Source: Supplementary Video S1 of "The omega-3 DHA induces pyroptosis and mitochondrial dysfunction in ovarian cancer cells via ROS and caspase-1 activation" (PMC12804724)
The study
The authors treat cultured A2780 human ovarian cancer cells with docosahexaenoic acid (DHA) and test effects on survival, type of cell death, oxidative state and mitochondria.

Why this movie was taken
It is one of three time-lapse movies (S1–S3) of cells kept in medium with propidium iodide (6 µg/mL). The conditions in this experiment were no DHA, 50 µM DHA and 100 µM DHA. The caption does not say which one this is; from file order it is probably the untreated control, but this is unsure. Single panel: grey is the transmitted-light image of the cells; red is propidium iodide, a dye that intact membranes keep out and that fluoresces inside cells whose membrane has become permeable. Imaged on a CELLCYTE X live-cell imager, starting immediately after treatment. The printed clock runs from 00:00 to 24:00 (read as hours:minutes), with about 25 distinct frames, so about one per hour. Scale bar 100 µm. The paper does not explain the large red-tinted background area.

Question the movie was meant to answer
Do cells take up propidium iodide over 24 h in this condition, and if so when and how many, and how do the cells look meanwhile?

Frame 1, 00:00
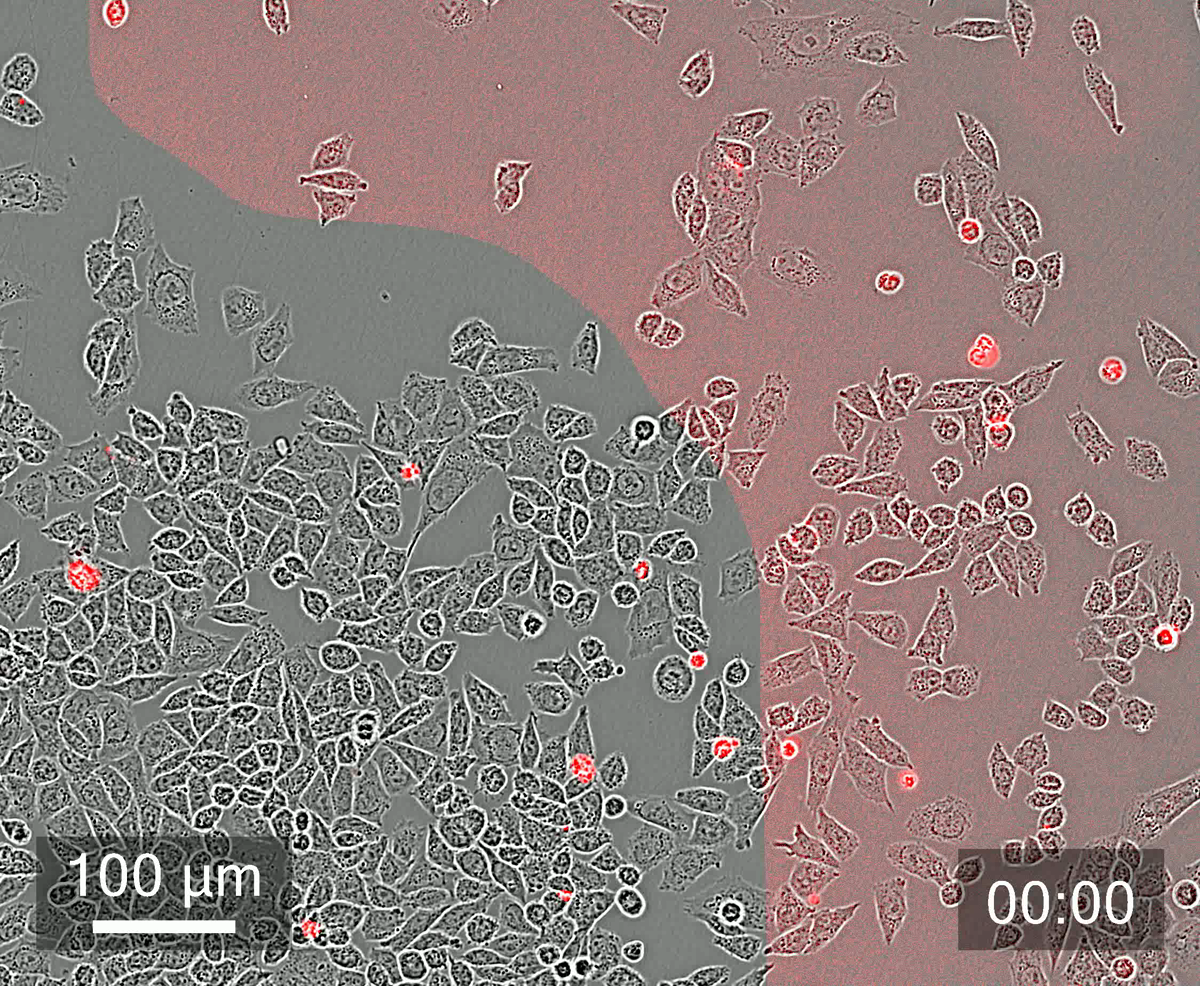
These are A2780 ovarian cancer cells, an adherent epithelial line that normally spreads on plastic, crawls, and rounds up to divide. Each living cell keeps propidium iodide out with an intact plasma membrane. If that barrier fails, the dye enters, binds nucleic acids and fluoresces strongly, so it reports late membrane rupture but not whether the cell died by apoptosis, pyroptosis, ferroptosis or another route. The experiment asks whether DHA, a polyunsaturated fatty acid that enters membranes and is prone to peroxidation, breaks that barrier; this movie is probably the untreated baseline, though that is unconfirmed.

At the start the culture is largely viable. Several hundred cells are attached as polygons or spindles, packed into an almost continuous sheet in one region and scattered in small groups elsewhere, leaving room to grow. One pair joined at a narrow waist looks like daughters finishing division, and the dye-free round cells are probably mitotic or weakly attached. Only about twenty cells or fragments carry compact, bright propidium iodide, many of them small and round. With imaging starting right after treatment, these probably died during earlier culture or handling. The broad, sharp-edged signal crosses cells and bare plastic alike, so it does not indicate uptake.

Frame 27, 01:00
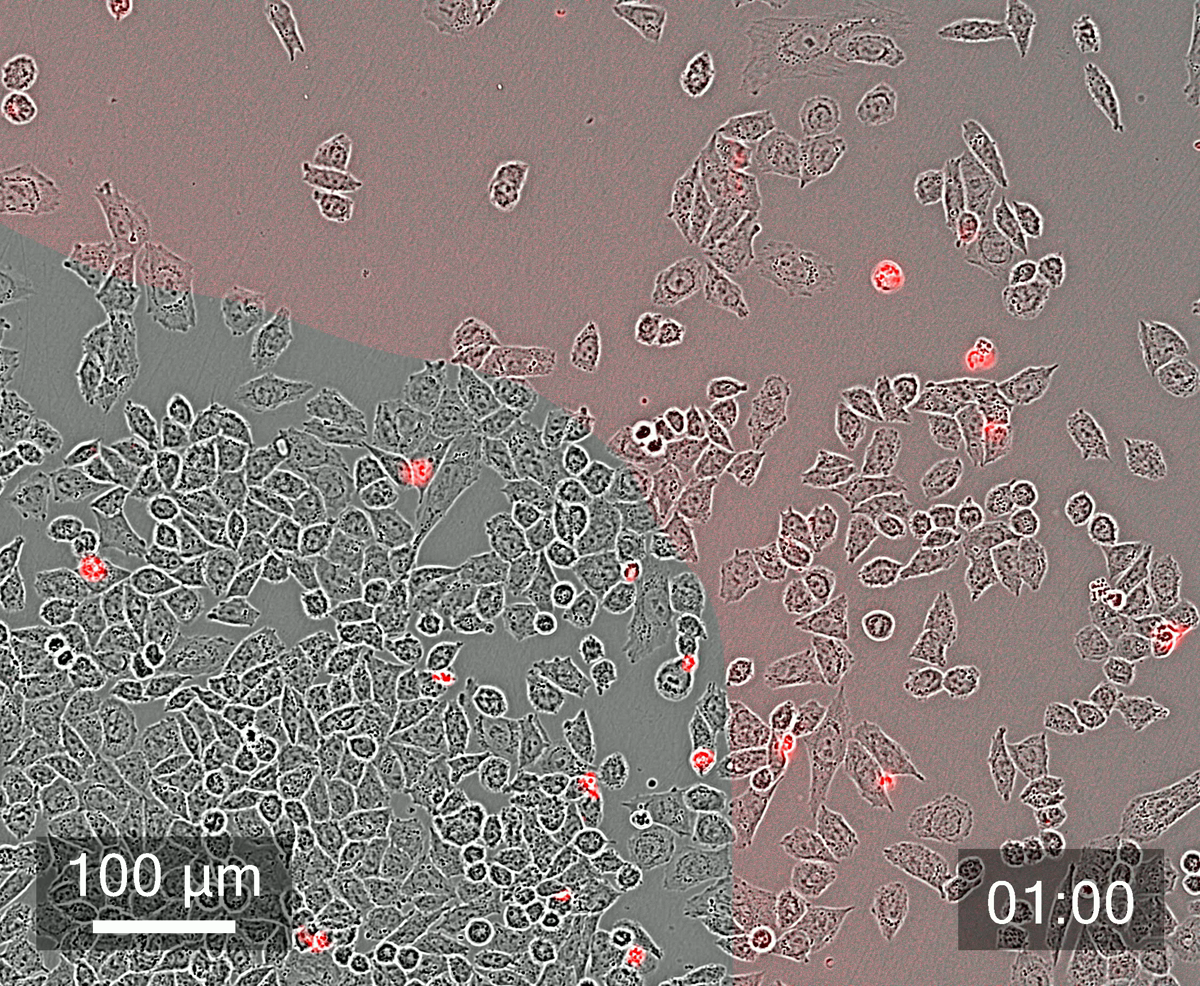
The culture holds its membrane barrier through the first hour: there are about as many compact propidium iodide bodies as before, or slightly fewer, and no group of spread cells fills with dye. Many of the bright bodies shift by a cell width or less, a few disappear and a few turn up among living neighbours. This fits loosely attached dead cells drifting or leaving focus, though hourly sampling cannot exclude a few new ruptures.

One cell in a sparse group is evidently dying without rupture yet. Where only spread cells lay at 00:00, it has collapsed into a dense head with a cluster of small blisters and takes up no bright dye, a shape typical of apoptosis, though shape alone cannot prove the route.

The living cells stay active and already divide. Two pairs of small, smooth round cells stand in the sheet where spread cells lay an hour earlier, probably fresh daughters. In the sparse region, an edge cell stretches away from its group, as expected of crawling cells. An isolated polygonal cell in the looser region rounds up without dye and shows a central bar, probably aligned chromosomes.

The tint's boundary now cuts straight through individual cells, supporting the view that it is not uptake.

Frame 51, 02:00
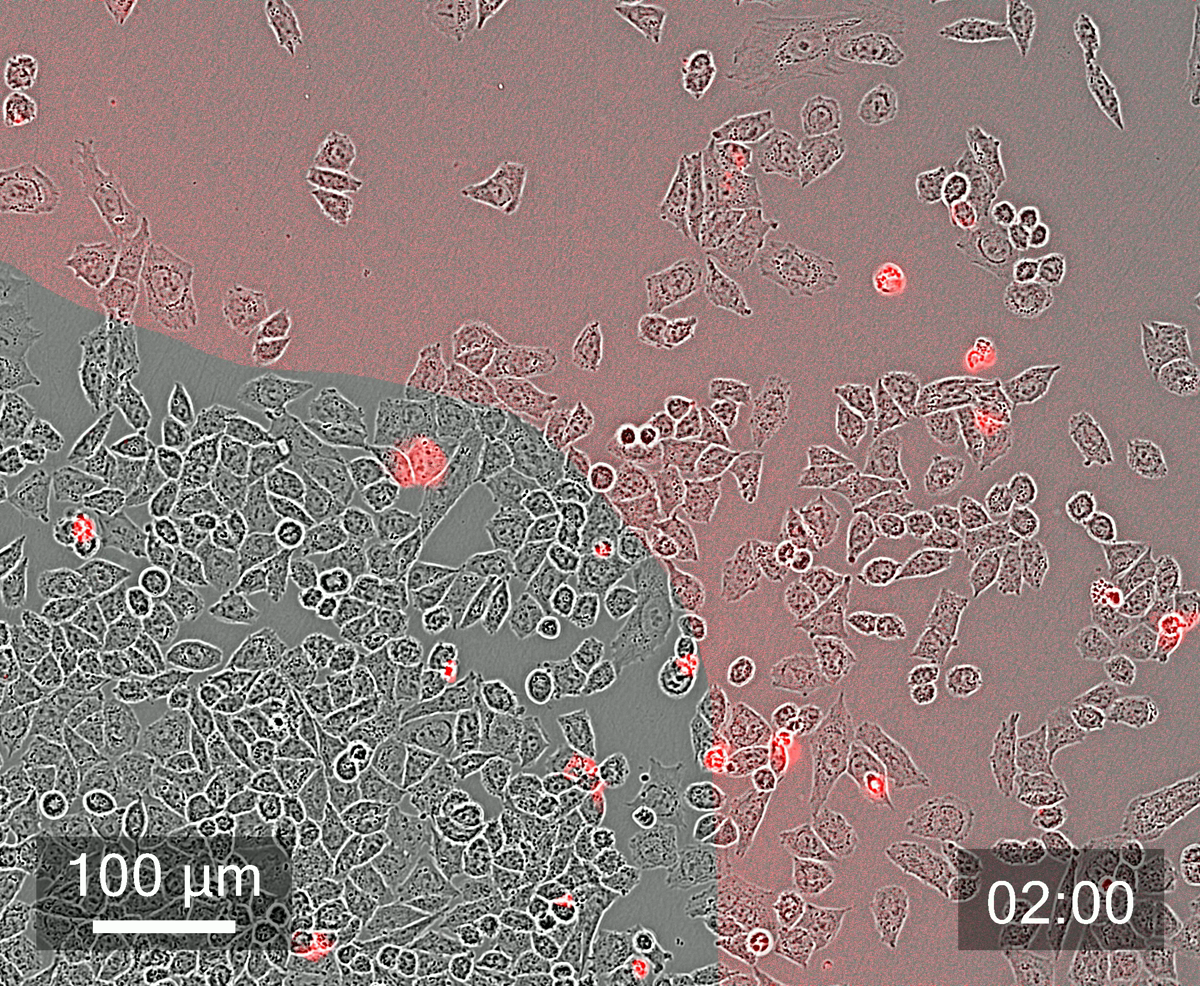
Proliferation goes on while the membrane barrier of nearly all cells holds. The isolated round cell in the looser region has become two small touching cells, so it was in mitosis rather than detaching, and a spindle cell at the sheet's upper fringe has probably also divided, leaving two cells with a sharp border between them. The small round pairs seen in the sheet at 01:00 have flattened and regained angular edges, as daughters do when they rebuild adhesions. At least two polygonal cells in the sheet round up without dye, probably entering mitosis next.

The blistered cell in the sparse group begins to take up propidium iodide in its dense head, after a full hour in which it was collapsed and unlabelled. Its membrane is therefore probably failing late in a death that had already begun.

Compact propidium iodide bodies remain at about twenty. One large signal broadens into a diffuse disc, but the borders of the spread cells beneath run through it unchanged, so it is more likely a dead cell lifting out of focus than neighbours rupturing. Another body shifts onto two adjacent round cells, as loose debris would.

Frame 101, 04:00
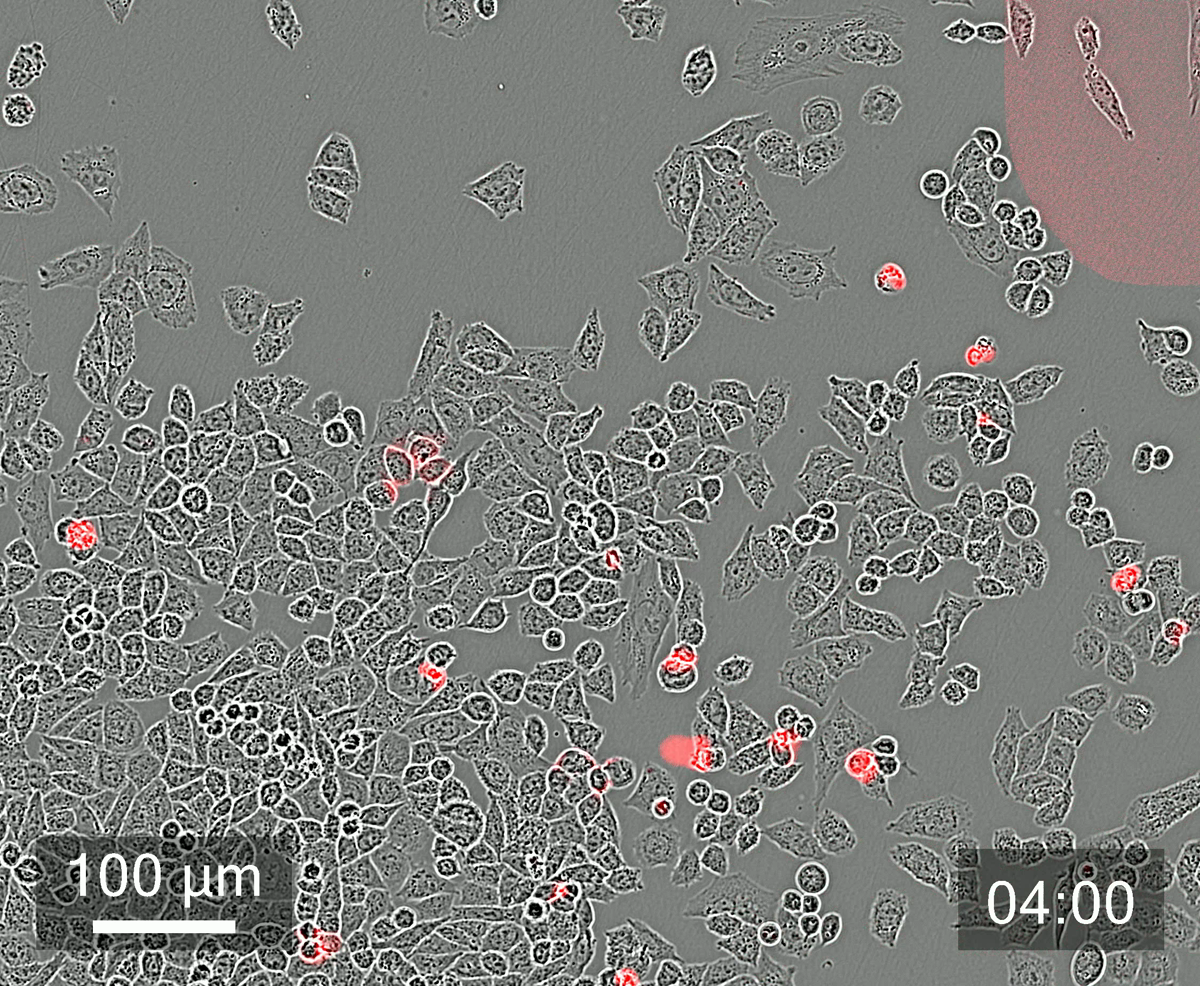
Proliferation continues, now with two convincing new membrane failures. Beside a flat cell in the gap at the sheet's edge, a small, shrunken round cell was dye-free at 02:00, shows a propidium iodide core by 03:00 and keeps it at 04:00. In the sparse group, the blistered cell whose head had begun to stain is labelled through its fragments by 03:00 and by 04:00 is a single brightly stained body. Both cells had condensed or blistered before the dye entered them fully, so they were already dying and lost their membranes late; this suits apoptosis, but the route cannot be told from this.

Nearby, a round cell shows a bar resembling a metaphase plate at 03:00, and two small round daughters lie in its place at 04:00. At least two other cells in the sparse region have become touching pairs, and several more round up dye-free, so divisions far outnumber new ruptures.

The spread cells uncovered as the tint retreats carry no nuclear dye, further evidence that it was not uptake. The diffuse disc has faded to faint rims over intact cells, confirming that they had not ruptured.

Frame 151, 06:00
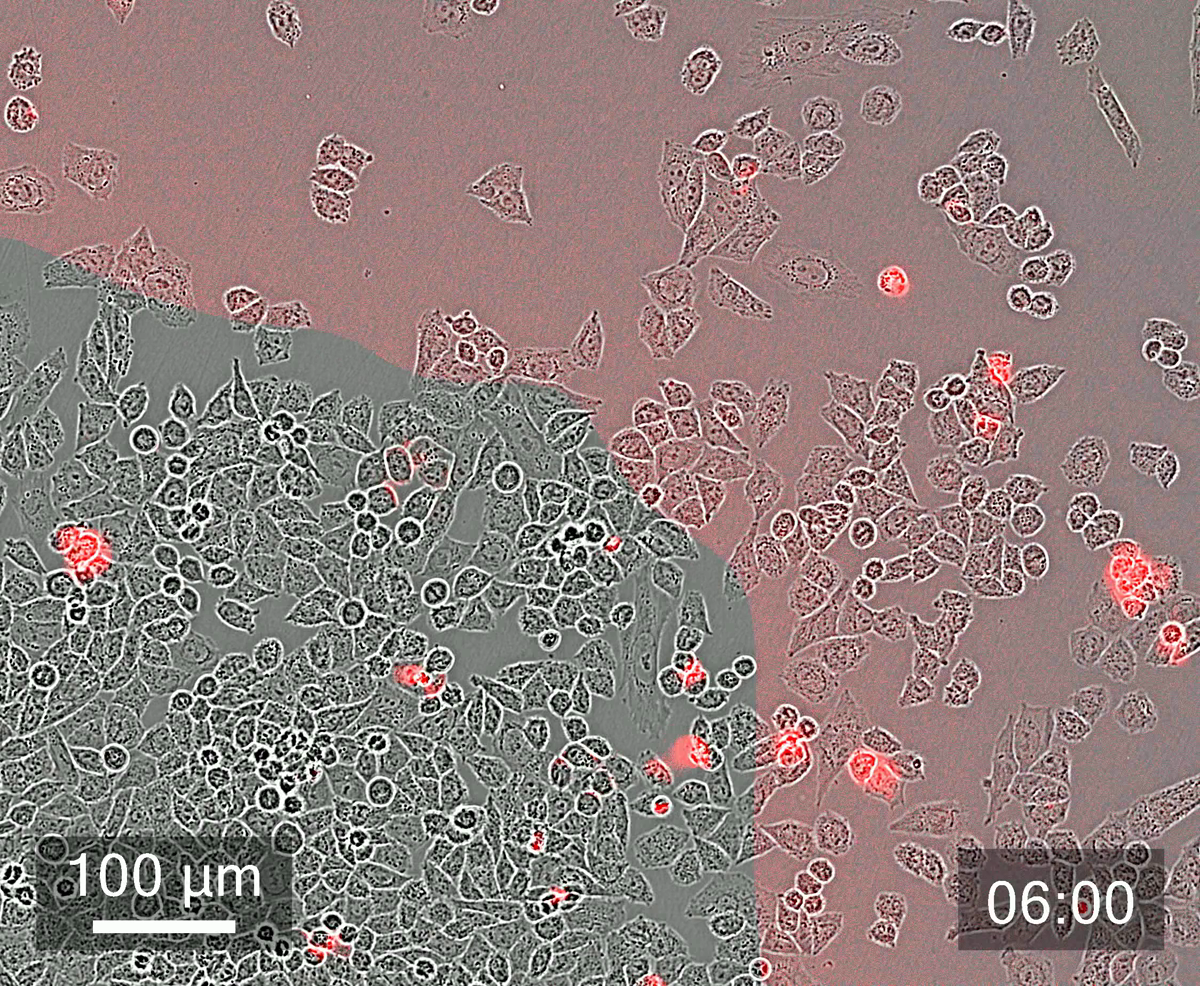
The culture keeps dividing while a few individual cells lose their membrane barrier. In the isolated column of three cells, the top one rounds up by 05:00 and two small daughters sit in its place by 06:00. An oval cell beside the gap at the sheet's edge has likewise become a touching pair. Other round, dye-free cells show a central bar, probably aligned chromosomes.

A small, condensed body deep in the sheet is dye-free at 04:00, takes propidium iodide by 05:00 and stays labelled, again suggesting that shrinkage precedes rupture. The body that failed earlier near the gap is now more fully stained. Two dye-positive clumps have enlarged. One formed around the blistered cell that ruptured by 04:00, against which a dye-free dividing pair lay at 05:00; by 06:00 a haze covers that pair and its neighbours, whose borders stay sharp. Dead material spreading over living cells is therefore likelier than their rupture, though neither is excluded. In this clump much of the growth comes with the tint's return, so imaging probably exaggerates it.

The tint's sudden spread over more than half the field includes bare plastic and leaves spread cells unchanged, so it is not mass uptake, though it makes faint new signals there unreliable.

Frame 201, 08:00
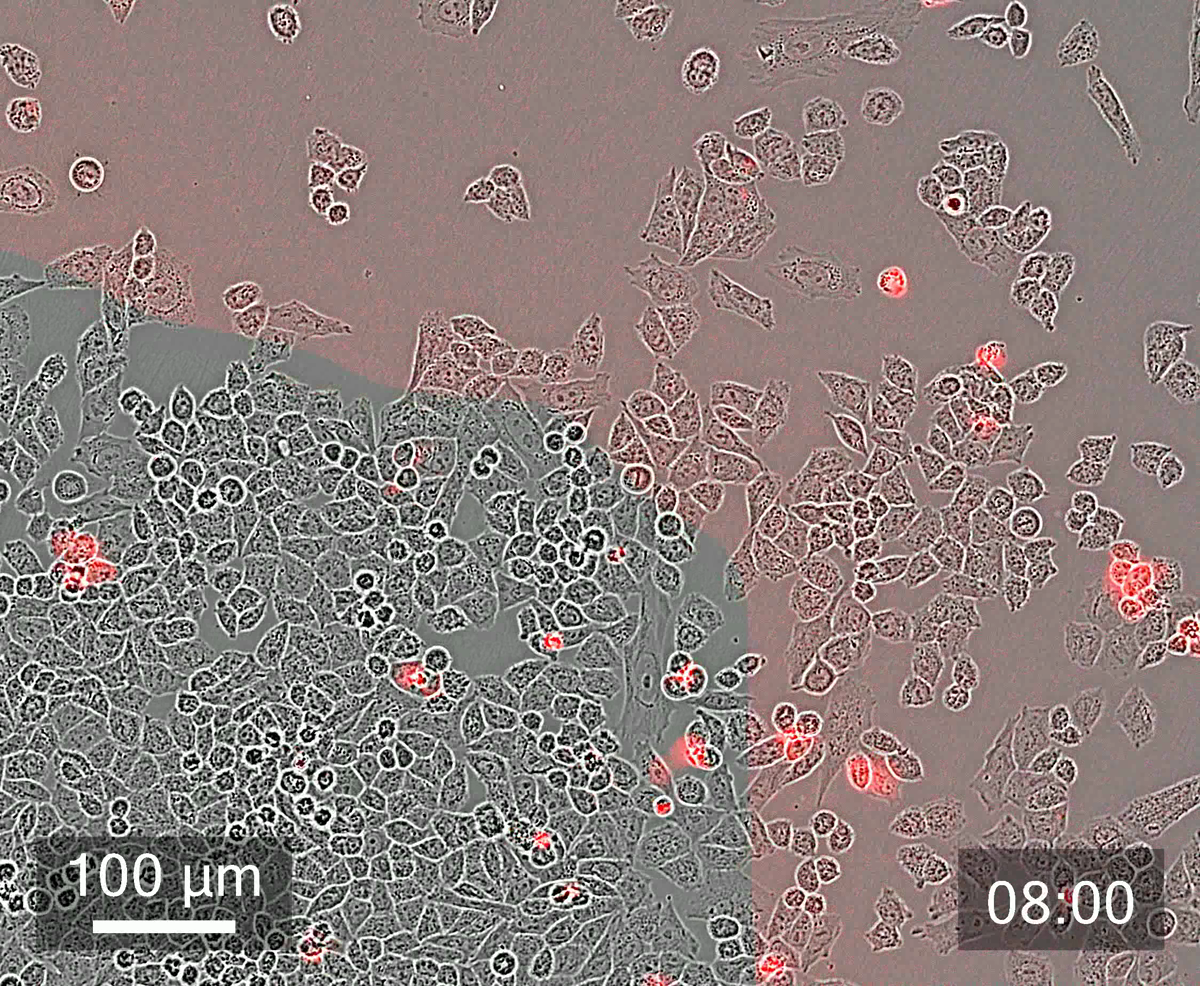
The population keeps growing, and membrane failure stays confined to single, already condensed cells. In the isolated column, the middle cell has left two round daughters by 07:00 while the bottom cell rounds up with a central bar; the bottom cell leaves its own two small daughters by 08:00, so all three original cells have divided within four hours. A cell of the nearby triangular pair also rounds and divides, making a trio. At the sheet's upper fringe, a compact pair at 07:00 lengthens by 08:00, probably as the daughters re-adhere. A flat cell farther out pulls in to a smooth, dye-free sphere within the last hour, probably entering mitosis.

In the gap at the sheet's edge, a small round body, dye-free at 06:00, shows a speck of propidium iodide at 07:00 and stains strongly by 08:00. This again suggests that shrinkage precedes permeability, with the death route still unknown. The body at the field's lower edge also brightens, by rupture or drift.

The two enlarged clumps rearrange without growing further, which weakens the idea that permeability was spreading to their neighbours.

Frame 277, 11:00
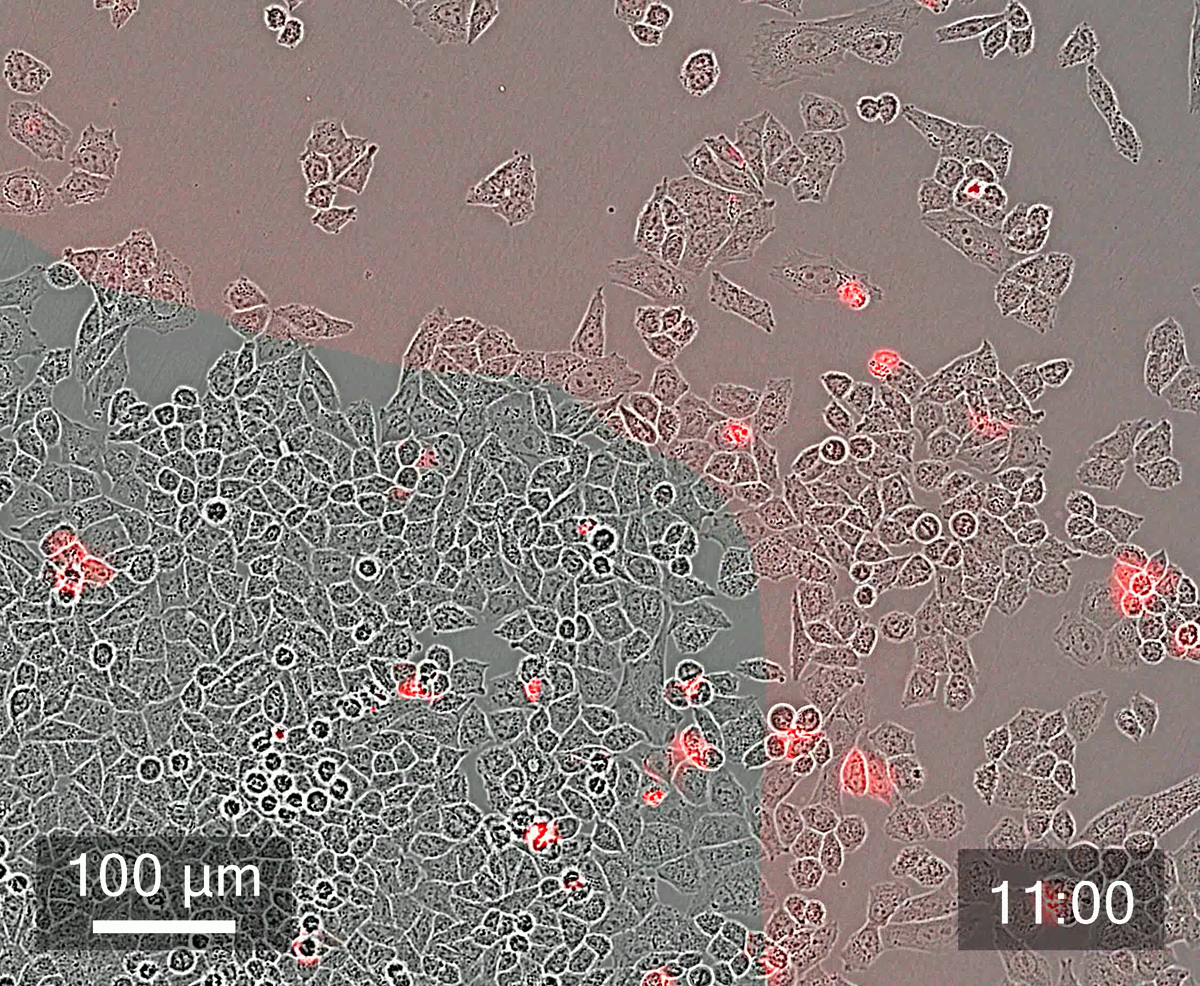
The culture keeps dividing and fills its remaining space, while one cell shows the route to membrane failure more completely. Near the sheet's margin, a cell that still looks spread at 08:00 gives way to a shrunken, lobed body by 09:00, which turns into a condensed sphere with faint propidium iodide by 10:00 and stains brightly by 11:00. This collapse before permeability suits apoptosis with late rupture, though hourly shape alone cannot prove it.

Divisions remain far more common. An isolated spindle cell becomes two round daughters by 09:00, which stretch out again along the old axis by 11:00. A two-cell group becomes four as both members divide, one after showing a metaphase-like bar. The flat cell that had pulled into a sphere is replaced by what are probably two spread daughters, supporting mitosis over detachment. New and spreading cells narrow the sheet's gaps.

Two bright bodies outside the sheet drift, one onto an intact flat cell, so neither marks new uptake. A cluster low in the sheet brightens, by rupture or aggregation.

